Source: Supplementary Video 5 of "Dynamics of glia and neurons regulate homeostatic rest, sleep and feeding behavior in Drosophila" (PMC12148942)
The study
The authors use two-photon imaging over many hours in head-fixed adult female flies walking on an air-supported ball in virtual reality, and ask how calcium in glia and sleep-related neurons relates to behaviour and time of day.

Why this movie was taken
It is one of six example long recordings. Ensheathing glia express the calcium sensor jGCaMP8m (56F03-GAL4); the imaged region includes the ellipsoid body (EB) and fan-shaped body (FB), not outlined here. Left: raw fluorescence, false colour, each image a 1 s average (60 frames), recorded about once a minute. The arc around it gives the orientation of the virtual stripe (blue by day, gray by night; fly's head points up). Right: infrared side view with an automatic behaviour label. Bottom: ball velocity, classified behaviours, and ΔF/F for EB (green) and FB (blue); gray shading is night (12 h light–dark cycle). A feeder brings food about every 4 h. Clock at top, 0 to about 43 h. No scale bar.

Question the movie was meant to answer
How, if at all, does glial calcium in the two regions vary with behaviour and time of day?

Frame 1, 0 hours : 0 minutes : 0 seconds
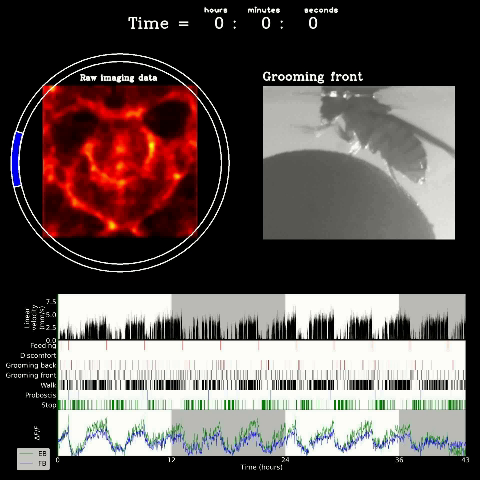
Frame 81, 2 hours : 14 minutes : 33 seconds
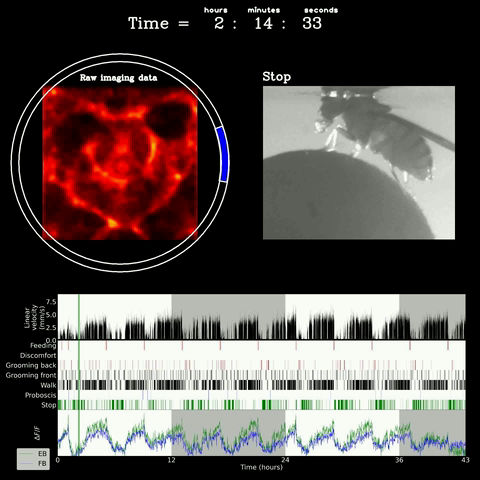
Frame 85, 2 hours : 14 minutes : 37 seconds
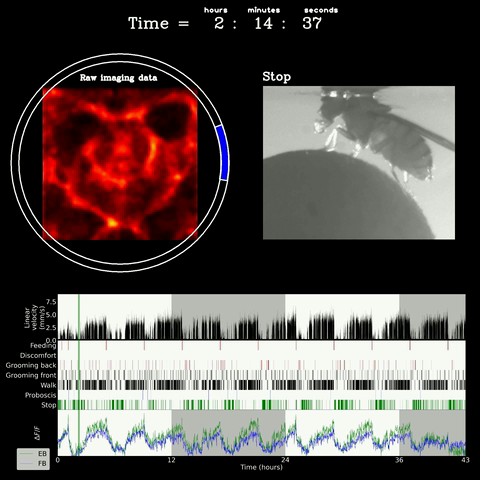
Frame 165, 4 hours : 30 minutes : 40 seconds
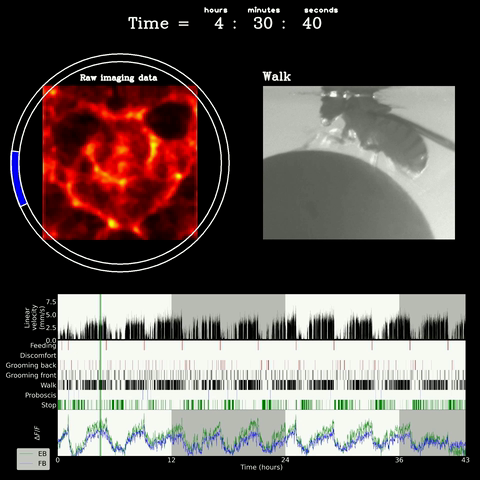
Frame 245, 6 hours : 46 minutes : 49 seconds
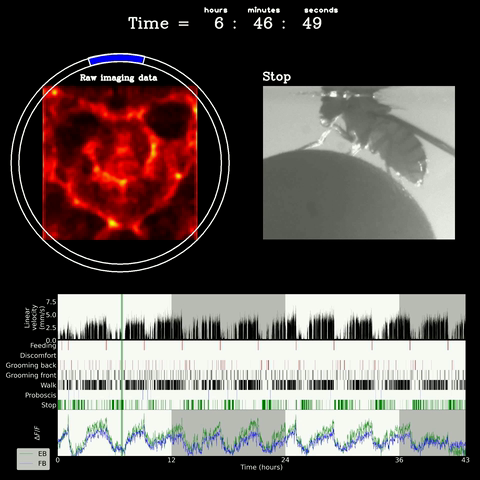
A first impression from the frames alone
Glia charge over hours of wakefulness and discharge within about an hour, in light and in dark. Seen: both regions make repeated asymmetric swings that rise over one to three hours of walking and fall over about an hour, with no obvious step at 12, 24 or 36 h. The current act does not set the level: front grooming occurs at low, intermediate and high calcium, and late walking leaves calcium low. Established: jGCaMP8m responds far faster than these swings. Inference: ensheathing glia behave like a leaky integrator of waking neural or metabolic load, on an ultradian scale that could serve a rest homeostat. Regular meals confound this.

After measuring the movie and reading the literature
Glial calcium charges while walking, drains after meals
In this fly, calcium in the brain's ensheathing glia climbs over about two hours of mostly walking and falls within about an hour once it has been fed and rests, by day and night; this is the main result the source paper already reports, models and tests.

Ensheathing glia wrap brain compartments. The slow swing the first reader saw in their calcium is real. From the drawn traces of this fly, ellipsoid-body calcium takes a median of 0.95 h to fall 90% of the way after a meal and 2.27 h to climb back. Rise is slower than fall in 47 of 54 ellipsoid-body cycles over six flies and in 45 of 53 fan-shaped-body cycles, though only 3 of 6 in fly 4. None of three light changes brings a step. Raw images brighten with the trace while anatomy stays in place sideways; slow focus change I could not exclude.

What the movies do not show is that rest by itself drains the signal. Calcium is lower one hour after 59 of 60 scorable meals, and in rest-dominated half hours it falls in 72 of 113 soon after a meal but only 25 of 61 far from one; this fly has none of the latter. The far windows are few and often start low, but the test did not favour rest alone. The paper supplies the answer: a blocked ball after feeding prevents the fall, meals during forced walking do not reset calcium, and calcium falls within immobility bouts in six of six flies.

The charging half is clearer. Calcium rises in 123 of 166 walk-dominated half hours far from meals. Filtered activity beats time-shifted activity in six of six flies. A two-time-constant model beats instantaneous behaviour on held-out data in 18 of 24 fits, ties in 2 and loses in 4, with poor fits in flies 2 and 6. Fly 2, unfed for 16 h, kept walking and held a plateau without a 4 h cycle, so in that one fly the rhythm is not autonomous.

So "leaky integrator" describes these six flies, mainly on the paper's experiments. That the integrated quantity is neural or metabolic load is untested in this movie. The late low ceiling after 37 h at similar walking does not fit a fixed range; the paper allows for slow drift of range.

All of this is the paper's central claim, plotted for each fly, with sleep loss and food loss and grooming terms. Its model charges faster than it drains; the slow visible rise reflects walking mixed with pauses. An inert fluorophore in spontaneous recordings was not found in what I read. The finding is right in substance, already published in its source, and of low interest as a discovery.

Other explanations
1. Meals themselves help cause the fall. About 12%. For: 59 of 60 scorable meals are followed by lower EB; falls are commoner near meals than in rest far from them (72/113 v 25/61); post-meal stop fraction does not predict the drop within flies (r -0.34 to 0.43, n 7-12). Against: the paper's blocked-ball-after-feeding and sleep-deprivation trials. The movie alone cannot separate meal from rest.
2. Motion, focus or calcium-independent fluorescence as the main cause. About 5%. Against: stable in-plane pattern; the paper's z-correction changes dF/F by at most 0.1. For: no inert fluorophore or pH sensor in spontaneous long recordings found in the passages I read; my gain test failed.
3. Autonomous ultradian clock. About 1%. Against: fly 2; frequent feeding in Fig 2g removes the 4 h waves.
4. Light or circadian drive. About 1%. Against: 0 of 3 steps. The paper does report a weaker circadian share.
5. Sensor saturation or kinetics. About 1%. Against: Supp Fig S9 legend and hours-long swings.

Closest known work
PMC12148942 (the source; opened in text, figures and supplement): same recordings, same claim, with the model and the enforced-effort, enforced-wake and changed-meal tests the first reader asked for. Left as new: nothing of substance.
PMC12494269 (opened in passages; primer on mouse astrocytes): astrocyte calcium is higher in wake than sleep. Differs in species and cell type; no hours-long charge and discharge in the passages read.
Not opened, abstract only: PMC10849968 (fly glial transcripts track sleep drive), PMC9326550 (mouse astrocytes proposed to integrate a noradrenaline waking signal), PMC9270026 (R5 neurons as sleep homeostat).

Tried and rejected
Lagged correlation: peak lag 0-9 min at about 5-7 min per pixel, uninformative. Drop size against post-meal rest: no relation. Rest away from meals: did not show a fall, 25 of 61 windows. Dark-region gain control: misplaced, then near display floor. Own time constants: fly 5 EB 0.38 up / 0.17 down with activity = 1 - stop, but 0.42 / 0.56 h with walk, so direction of asymmetry depends on the row used and the values are not relied on. Trace overlap: 46% of EB columns missing in fly 1, 20% in fly 3, filled from FB, so EB and FB are not independent there.

